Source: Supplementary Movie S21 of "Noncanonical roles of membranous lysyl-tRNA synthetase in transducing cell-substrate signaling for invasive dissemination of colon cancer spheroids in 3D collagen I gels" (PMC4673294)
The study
The authors embed spheroids of human colon cancer cells in 3D collagen I gels, change KRS levels or signalling proteins, and film whether cells leave the spheroids.

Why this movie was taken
It belongs to a set testing focal adhesion kinase (FAK). HCT116 cells stably expressing an shRNA against KRS (clone 2-1) were transduced for 12 h with adenovirus carrying HA-tagged wild-type FAK, then embedded in collagen I (2 mg/ml). Other movies in the set use control virus or other FAK forms. Single panel, greyscale, no fluorescent marker described; several spheroids are in view. Filming began about 3 h after embedding. The printed clock runs from 00:00 to 001:05:59, probably days:hours:minutes, so about 30 h; the caption's "every minute for 30 min" does not fit this, and the frame interval is uncertain. Scale bar 40 µm.

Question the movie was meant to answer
How do the spheroids and the cells at their edges behave over time when wild-type FAK is expressed in KRS-suppressed cells?

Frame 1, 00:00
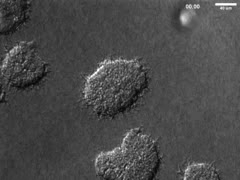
These are clusters of HCT116 colon cancer cells in a collagen I gel, where a cell can leave only if its grip on the matrix overcomes its attachment to its neighbours. In epithelial cells generally, cadherin junctions hold such clusters together, while integrins bind the matrix and signal through focal adhesion kinase (FAK) and Src to turn over adhesions and drive actin-based protrusion. KRS normally charges tRNA with lysine, but a membrane-associated pool has been linked to laminin receptor and integrin signalling and to cell dissemination. Here KRS is knocked down and wild-type FAK is added, probably to test whether FAK acts downstream and can restore invasion. The contrast comes from cell relief, so FAK level and activity cannot be read from it.

About 3 h after embedding, the spheroids are still cohesive: the central one, roughly 110 µm across, has a continuous margin and no cell has clearly detached from it. Its edge cells already probe the gel, with fine spikes up to about 10 µm long around most of the perimeter, probably filopodia or thin actin-rich protrusions. The neighbouring spheroids bear similar spikes, and the two-lobed one may be two fused aggregates. Probing has therefore begun without visible escape; whether the spikes become traction-bearing protrusions is still open.

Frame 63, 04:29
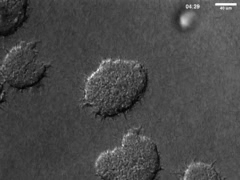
The edge cells are moving from broad probing to fewer, steadier contacts with the collagen, while the spheroids stay intact. The dense fringe around the central spheroid thins over the first two and a half hours, leaving separate, coarser spikes, mainly along its lower margin and at one corner. On the upper lobe of the two-lobed spheroid, a horn-like protrusion lengthens within the first hour, stays out until about 03:00, then draws back roughly 4 µm without letting go of its site. A site held for over three hours outlasts most filopodia, so integrin adhesions probably anchor it, although successive images are half an hour apart and quicker loss and regrowth would be missed. The left neighbour gradually extends two pointed protrusions several micrometres, and its margin becomes concave between them, as expected if anchored cells pull while the intervening edge is held under actomyosin tension.

The smoother margins and flatter cell relief may reflect tighter cell-cell cohesion, but a focus shift could contribute. The central spheroid keeps its width and no cell visibly detaches, so these protrusions have not yet produced escape. Whether added FAK stabilises them cannot be judged without the control.

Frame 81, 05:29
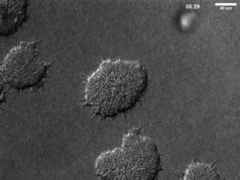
The edge cells hold their grip on the collagen without advancing: over this hour the spheroids keep their outlines and no cell visibly leaves. The central spheroid retains its corner spike and the coarse spikes along its lower margin in nearly the same places. The left neighbour keeps both pointed protrusions and the concave margin between them, and a coarse spike on the right flank of the two-lobed spheroid holds its reach of roughly 10 µm. With images half an hour apart, the same sites are occupied each time, which supports anchored contacts but cannot exclude quick withdrawal and regrowth in between. Probably integrin adhesions and actomyosin pull on the matrix are balanced by cadherin-based cohesion, so the attachments carry load without drawing whole cells outward. Probing continues alongside: fine spikes become a little clearer on the central spheroid's upper left edge and the top of the lower right spheroid.

The central spheroid's surface relief turns more granular while its outline stays fixed, so the earlier flattening was more likely a focus effect than tightening cohesion. The movie has not yet shown FAK-driven escape, though one static hour does not rule out a later response.

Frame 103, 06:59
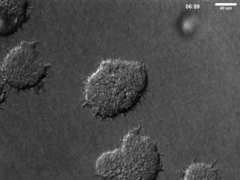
A local outgrowth now breaks the stalemate: an edge cell, or a few, on the upper lobe of the two-lobed spheroid pushes into the collagen. Its blunt protrusion draws out into a single tapered process, with the tip advancing roughly 5 µm, mostly in the last half hour, while the base stays continuous with the lobe. This regains about the reach the same site had in the first hours, so it looks like renewed extension from an anchored site. Probably actin polymerisation advances the tip while integrin adhesions hold it and contractility narrows the cell body behind. It is not yet escape, because no cell separates.

Elsewhere probing and holding continue, with one clear gain: the stub on the left neighbour's upper left margin draws out into a slender process about 15 µm long that reaches the edge of the field. The central spheroid keeps its outline but gains fine spikes along its lower right margin, while one coarse lower spike shortens, so not all of those contacts are stable. The left neighbour keeps its two points, and a branched protrusion below it becomes clearer. Outgrowth is therefore uneven between spheroids, perhaps reflecting variable FAK delivery or local matrix and cohesion, which this movie cannot separate.

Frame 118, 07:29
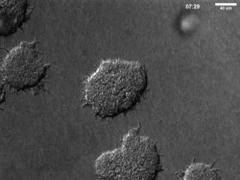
The outgrowth on the two-lobed spheroid holds rather than becoming invasion. Over this half hour its tip shifts by only a few micrometres and becomes slimmer, while its broad base stays joined to the lobe. The leading cell therefore keeps its foothold in the collagen without its body visibly following, probably because adhesion and actin growth at the tip have not yet generated enough traction to overcome cadherin junctions and matrix confinement.

Meanwhile, edge cells remodel their finer contacts. The left neighbour's lower protrusion spreads into more distinct branches, and a thin spike on its upper left side becomes longer. The central spheroid's corner spike bends into a hook but stays rooted in place, while some fine spikes along its lower right margin shorten or disappear. This fits actin-driven probing in which some contacts persist and others fail. Spheroid outlines barely change and no cell detaches, so escape remains unproven.

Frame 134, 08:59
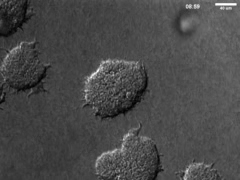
The edge cells are now consolidating a few footholds, and the clearest change is on the left neighbour. Its lower protrusion turns from a faint tuft of branches into a broader, star-shaped process, with one arm reaching several micrometres further into the collagen and another holding its earlier contact. Probably some branches gained integrin adhesions that resist pulling, so actin could fill the space between them and build a wider protrusion from separate probes. Part of this process could also have moved into focus.

The outgrowth on the two-lobed spheroid stays rooted. Its tip curves and shifts only a few micrometres, and the cell body still does not follow, so 90 more minutes of anchorage bring no invasion. The central spheroid keeps its outline, hooked corner spike and lower spikes, while some spikes on the lower right spheroid shorten. Stable attachment therefore still coexists with failed probing, and no cell visibly separates. Probably cell-cell cohesion remains stronger than the traction at these few sites.

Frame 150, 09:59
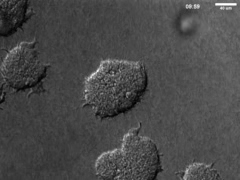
The edge cells mainly hold their existing footholds over this hour, and invasion makes no clear progress. The process on the two-lobed spheroid keeps its broad base and its reach, and only its curved tip straightens slightly. It has now been rooted for about three hours since it drew out, without the cell body following. This suggests that forming a durable protrusion is not the limiting step here. More likely, the traction behind it is too weak to break cadherin junctions, or the cell cannot open a path through the collagen. The movie cannot tell these apart.

Smaller contacts still turn over. On the left neighbour, the star-shaped process keeps its lower arm, but the arm pointing away from the spheroid becomes shorter or fainter, so last interval's gain there was not fully secured. The central spheroid keeps its hooked corner spike, while a fine spike on its right side and one along its lower margin shorten. Spheroid outlines barely change and no cell detaches.

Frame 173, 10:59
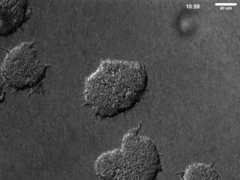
The spheroids remain in the same anchored, non-invading state for another hour: none of their outlines expands and no cell detaches. The leading cell on the two-lobed spheroid keeps its slender process and broad base almost unchanged. Four hours after this process drew out, its durable grip still has not become body movement, so stable attachment alone is evidently not enough for escape here.

Edge cells do exchange some finer contacts. On the left neighbour, the upper point loses its upturned tip and becomes shorter, while the lower star-shaped process keeps its main arms but looks leaner between them. Probably weakly held tips let go and are drawn back by actomyosin while better-anchored arms resist. The upper left spheroid's pointed protrusion becomes blunter, whereas fine spikes on the lower right spheroid become slightly clearer. Gains and losses at different sites suggest actin probing continues without a net invasive advance, although slight focus drift could affect the faintest spikes.

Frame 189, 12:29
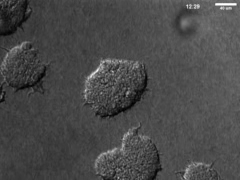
An edge cell at the top of the left neighbour gives up its grip on the collagen and rounds up. Its pointed protrusion, already shortening at the last note, is blunt within the first half hour, and by 11:59 a smooth, rounded bulge stands in its place, about 20 µm long and 16 µm high at 12:29. Probably its integrin adhesions disassembled and cortical actomyosin drew the process back. A faint bar crosses the middle of the rounded cell at right angles to its long axis, as chromosomes lined up on a metaphase plate would, so rounding for mitosis is the leading reading; simple loss of traction or early death remain possible until it divides or fragments. The bulge stays joined to the spheroid, so this is not escape.

The right-hand point of the same spheroid also becomes thinner, while the lower star-shaped process keeps its arms, so release is local. These losses show that hours of anchorage can be reversed. The two-lobed spheroid's process keeps its root and most of its reach, whereas the central spheroid's hooked spike slims and fine spikes on its right side become clearer. No spheroid expands and no cell detaches.

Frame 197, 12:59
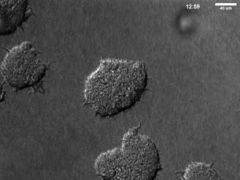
The leading cell on the two-lobed spheroid now searches for a second foothold: by 12:59 a thin new arm curves out beside its long-standing process, so the tip is forked into two diverging arms. Probably actin polymerisation started a branch at the widened front of this cell while the older arm kept its adhesion. It gains breadth rather than advance, since the base stays joined to the lobe.

The rounded cell at the top of the left neighbour remains a smooth bulge joined to its spheroid. It has neither divided, fragmented nor re-extended a process, and the bar across its middle persists, which favours a cell held in mitosis over a lasting loss of traction. Nearby edge cells keep probing: a fine spike becomes clearer on this spheroid's upper right margin, and the upper left spheroid's blunt protrusion looks more pointed again, although these small gains could partly reflect focus. The central spheroid's hooked spike barely moves. Release at one site has not spread to other footholds, which fits adhesion turnover controlled cell by cell. No outline expands and no cell detaches.

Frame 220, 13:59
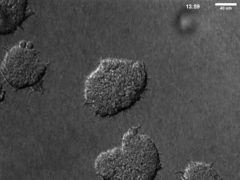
The edge cell that let go of the collagen at the top of the left neighbour now divides. It is still a single rounded bulge at 13:29, and by 13:59 two smooth, similar-sized cells, each about 13 µm across, sit side by side. This makes mitotic rounding the best explanation for its earlier retraction, rather than lasting loss of traction or death; apoptotic fragments would usually be less equal. Mitotic cells generally dismantle most focal adhesions and stiffen their cortex, then close an actomyosin ring between the daughters; in HeLa cells, mitosis weakens the grip on matrix while β1 integrins strengthen adhesion to neighbours (PMC10104879), which would help keep such a cell in place. The pair lies along the margin, and the bar seen earlier stood across that line, so the spindle probably lay parallel to the spheroid surface. Both daughters stay in contact with the spheroid: this is proliferation, not escape.

On the two-lobed spheroid, the leading process keeps both arms of its fork, and the newer one becomes more distinct, so the search for a second foothold continues. The upper left spheroid's protrusion sharpens and lengthens slightly. Other outlines hold, and no cell detaches.

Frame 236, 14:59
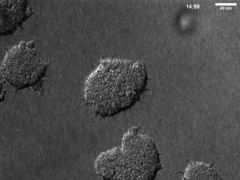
The two daughter cells are leaving mitosis and regaining interphase shape at the spheroid edge, at different speeds. By 14:29 the one farther right is already angular, with a point facing the collagen, while its sister is still round; by 14:59 the point is kept and the sister is less spherical and sits more snugly against the spheroid. This supports the division reading. After mitosis, cells generally soften their cortex and rebuild integrin adhesions, so the point is probably renewed actin protrusion within about half an hour of division. Both daughters stay attached, so the spheroid gains an edge cell without losing one to the gel.

Older footholds give ground. The two-lobed spheroid's leading process keeps both arms but draws back by roughly 5 µm, so its fork has not secured a forward hold; contractility probably outweighs adhesion at the tips. The slender process on the left neighbour's upper left margin, which had reached about 15 µm to the edge of the field, withdraws to about 10 µm. The central spheroid's hooked spike and the left neighbour's star-shaped process also shorten, while a spike on the central spheroid's lower right margin becomes sharper. No spheroid expands and no cell detaches.

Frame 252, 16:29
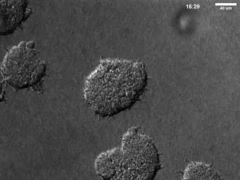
The edge cells are losing reach into the collagen rather than converting their footholds into invasion. On the two-lobed spheroid, the leading process folds in its forked tip, leaving a compact, blunt knob with short spikes by 16:29. Its base stays joined to the lobe, so the second foothold probably failed and contractility drew the arms back. The central spheroid gives up the hooked corner spike that had held its place for over half a day, with almost nothing left of it by 16:29. The left neighbour's right-hand point and the upper left spheroid's protrusion also become blunter, while the star-shaped process looks fainter, perhaps partly from focus.

The two daughter cells stay at the spheroid edge. The left one sits lower and more flush with its neighbours, probably rebuilding cadherin contacts. The right one keeps its angular corner facing the gel but extends it no further, so its protrusion after division is lasting but small.

Probing continues: the process on the left neighbour's upper left margin regains a micrometre or two, and a spike lengthens on the central spheroid's lower margin. No spheroid clearly expands and no cell detaches.

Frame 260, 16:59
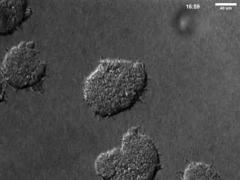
The spheroids stay in their anchored, non-invading state over this half hour: no outline expands and no cell detaches. The compact knob on the two-lobed spheroid keeps its short spikes and broad base, neither re-extending nor sinking further into the lobe. Its retraction has therefore paused, probably because the remaining adhesions balance the contractile pull.

Probing continues with gains and losses. On the central spheroid, a small stub at the lower right margin draws out into a coarse, pointed spike, and fine spikes appear near the upper right corner. On the left neighbour, the upper left process shortens by several micrometres and thickens, so that contact probably failed to secure a lasting hold, while a thin spike below the daughter cells becomes clearer. The daughters remain attached side by side; the right one keeps its pointed corner toward the gel, compatible with slow respreading. A faint line now crosses the central spheroid's upper right surface, perhaps a cell border or fold, though a focus shift could also reveal it.

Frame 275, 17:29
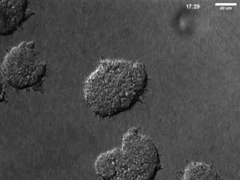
The edge cells renew their probing of the collagen at a few sites, but this brings no invasion: spheroid outlines hold and no cell detaches. On the upper left spheroid, the protrusion that had become blunt draws out again into a point, gaining roughly 5 µm. Probably actin polymerisation restarted at a site that kept some adhesion, so the earlier blunting was a reversible loss of reach. The central spheroid's lower right spike also becomes coarser and forks at its tip, while spikes along its lower margin shorten, so gains and losses still offset each other.

The compact knob on the two-lobed spheroid scarcely changes, so resumed probing elsewhere has not revived the most advanced outgrowth. The two daughter cells remain attached with little further spreading, and the thin spike below them weakens again. The faint line across the central spheroid persists, making a real cell border or fold somewhat more likely than a passing focus effect.

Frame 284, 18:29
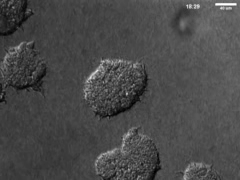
Edge cells at the base of the left neighbour push back into the collagen, reversing part of the retreat. Their star-shaped process holds through 17:59, then by 18:29 one arm draws out into a slender, tapered point reaching roughly 8 µm further. Probably actin polymerisation drove this arm forward from a site still held by integrin adhesions; new reach from an old foothold fits repeated cycles of extension and withdrawal. At the top, the right daughter keeps its point facing the gel, and its sister is less rounded, so slow respreading after division is better supported. Both remain attached.

Beside the daughters, an edge that had been a smooth bulge turns at 18:29 into a ring around a hollow, roughly 10 µm wide. A large bleb, a vacuole or a cell changing shape could look like this, and one image cannot decide.

Elsewhere, losses offset gains: the central spheroid's forked lower right spike shortens, the upper left spheroid's point draws back slightly, and the two-lobed spheroid's knob barely changes. The faint line across the central spheroid has largely disappeared, so a lasting cell border is less likely. No spheroid expands and no cell detaches: the new arm is protrusion without escape.

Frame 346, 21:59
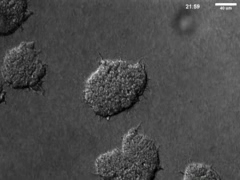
The leading cell on the two-lobed spheroid resumes its outgrowth after hours of pause. A thin spike lengthens from the compact knob from about 19:29 and by 21:29 is a straight, tapered process, with a net gain of roughly 6 µm. The knob behind it scarcely moves, so this is renewed actin-driven protrusion rather than cell advance; the earlier retraction evidently left the site able to protrude.

On the central spheroid, a fine spike roughly 10 µm long appears at the upper left corner by 20:59. A rounded body a few micrometres across swells on the lower margin from about 19:29, where a short spike stood, and persists. It is too small to be a whole cell, and is probably a bleb or a swollen protrusion. Inside the two-lobed spheroid, a small refractile body at a fixed place becomes conspicuous from about 20:29, perhaps a vacuole or the remnant of a dead cell.

On the left neighbour the ring-like edge is gone by 18:59, leaving a rougher margin and no shed fragments. Its lower arm shortens slightly and its upper left process disappears by about 20:00. The left daughter merges further with the spheroid, while the right one stays angular and distinct. Outlines hold and no cell detaches, so reach still turns over without invasion.

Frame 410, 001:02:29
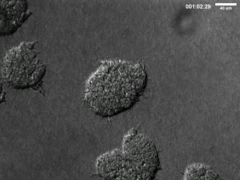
An edge cell at the top of the left neighbour, probably the right-hand daughter of the earlier division, reaches further outward. The angular corner it has kept since soon after division draws into a point reaching about 6-8 µm further into the collagen by 001:02:29, so its protrusive activity has strengthened, presumably with rebuilt integrin adhesions. The cell stays joined to the spheroid, and division has still released no cell.

On the central spheroid, the long upper left spike is withdrawn within about 90 minutes, so it was a failed probe. The small rounded body on the lower margin narrows into a stub and then a pair of fine spikes, so it was more likely a swollen part of an attached protrusion than a shed fragment. Short spikes also become clearer on the left margin.

The two-lobed spheroid's process keeps most of its reach but thins, and its knob does not advance. Spheroid outlines hold and no cell detaches, so more than 26 hours of filming show sustained probing without escape.

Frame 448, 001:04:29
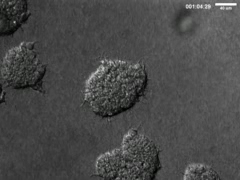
The leading cell on the two-lobed spheroid is pulling in its body rather than following its protrusion. Its knob becomes rounder and smoother over these two hours, about 15 µm across, while the process ahead thins to a fine thread that still reaches almost as far. Probably cortical contractility has rounded the cell while residual adhesions hold the thread, much like a retraction fibre. Mitotic rounding is possible, as at the left neighbour earlier, but only a division would show it.

The cell at the top of that neighbour also looks rounder, keeping a thin point, so its renewed grip has not become spreading. The lower star-shaped process draws in slightly, and the upper left spheroid's protrusion blunts.

The central spheroid probes more actively: a spike on its lower left margin gains several micrometres by 001:03:29 and persists, and fine spikes become clearer at its upper left and lower right edges. Actin-driven protrusion is thus still active this late, but no outline expands and no cell detaches.

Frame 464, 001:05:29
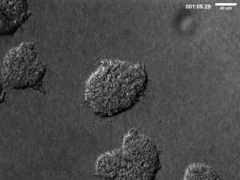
The spheroids stay anchored and non-invading: over this hour no outline expands and no cell detaches. The leading cell on the two-lobed spheroid remains a rounded knob that has neither divided nor moved forward, and its thread grows fainter but keeps most of its reach. Two fine spikes also become visible on the other side of the knob, so the rounded cell either still probes or is held by further thin fibres. Adhesions at these tips probably still hold while the contracted cell body gains nothing from them. Mitotic rounding is still possible, but nothing yet supports it over simple retraction.

At the top of the left neighbour, the cell that had looked rounder becomes angular and flatter against the spheroid, so that rounding was brief and probably reflects fluctuating contractility rather than another division. The lower process on the same spheroid keeps its arms, and one tip becomes slightly sharper. The central spheroid's lower left spike keeps its place and length, suggesting a stable adhesion.

After more than 29 hours, these cells still protrude, grip and divide without escaping. Without the control virus and a readout of FAK, this cannot show whether FAK changed that behaviour.

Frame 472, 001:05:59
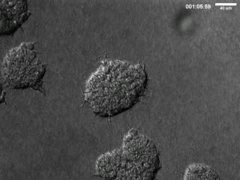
The spheroids end the movie as they have spent most of it: anchored, cohesive and non-invading. No outline expands and no cell detaches over this last half hour. The leading cell on the two-lobed spheroid remains a rounded knob with its fine thread still faintly visible. A small bulge at its base looks slightly more distinct, but no clear pair of daughters has formed, so mitotic rounding stays unproven. The central spheroid's lower left spike and the left neighbour's lower process keep their positions, probably because their integrin adhesions still resist contractile pull. The surface relief shifts without any change in outline, which could be small cell movements or focus.

Over about 30 hours, then, edge cells protruded, withdrew and divided, yet none visibly left. Wild-type FAK was therefore not enough for visible escape here, if it was expressed as intended; whether it altered protrusion or adhesion needs the control virus and a FAK readout.

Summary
Each HCT116 spheroid is held together by cell-cell adhesion, probably cadherin-based, while its edge cells extend protrusions, probably actin-driven, and grip collagen, probably through integrins. At 00:00 a fringe of fine spikes surrounds the spheroids; by 04:29 fewer, coarser contacts remain. On the two-lobed spheroid, a horn present in the first hours draws back, then re-extends by 06:59 as a tapered process; by 08:59 the left neighbour has a star-shaped one. The tapered process stays rooted for hours, forks by 12:59, and retracts to a knob by 16:29. It re-extends by about 21:29, then thins to a thread as the knob rounds by 001:04:29. On the left neighbour, an edge cell retracts, rounds by 11:59 and divides by 13:59; its daughters stay attached, one already angular by 14:29. The central spheroid gains and loses spikes throughout, including a corner hook lost by 16:29. At 001:05:59 every visible spheroid keeps nearly its original outline, and no cell has visibly detached: grip and release cycle without net invasion. Images are half an hour apart, so faster probing is not recorded.

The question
The movie answers this partly. It clearly describes behaviour: spheroids stay cohesive while edge cells protrude, hold, retract and occasionally divide. Between 00:00 and 001:05:59 the central spheroid's footprint changes by only about -5%; 06:59 to 08:59 shows the strongest outgrowth, 16:29 its retraction, and 13:59 the division. Sibling movies, identified by file order, give a comparison. Parental spheroids with control virus spread to about three times their footprint and send elongated cells into the gel, whereas KRS-suppressed spheroids with control virus stay cohesive (about -6%) and also bear long-lived spikes. So wild-type FAK did not visibly restore dissemination over about 30 h, if it was expressed as intended, and the spikes here need not be its effect. With one movie per condition and no readout of FAK level or phosphorylation, a subtle change in protrusion or adhesion cannot be judged. Escape outside the focal plane or field could also be missed.

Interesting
1. Durable protrusion is uncoupled from body movement. The two-lobed spheroid's process held for hours without its cell following, and a coarse spike site on its flank stayed occupied from 04:29 to the end, so traction, cell-cell release or matrix pore size may be limiting. I am confident of the behaviour, not the cause. Traction microscopy, E-cadherin blocking and lower-density collagen would separate these.

2. Division briefly interrupts grip. The mother cell's protrusion was lost before division, a bar across the rounded cell probably marked its aligned chromosomes, and both daughters stayed at the margin (10:59 to 18:29). In other cells, focal adhesions are dismantled at mitotic entry (PMC9106588), and mitotic HeLa cells grip matrix less but neighbours more (PMC10104879), which could limit how long footholds last without releasing cells. The division is nearly certain; generality is not, from one event. A histone marker with labelled paxillin, followed across many divisions, would test it.

3. Spheroids do not enlarge in about 30 h, though HCT116 cells in standard culture usually double within about a day. Confinement, cell death or KRS suppression could slow growth, but expansion in depth would be missed. The KRS-suppressed control also fails to enlarge, so FAK is unlikely to be the cause. My confidence is low to moderate. Volume imaging with EdU and cleaved caspase-3, compared with control shRNA, would test it.

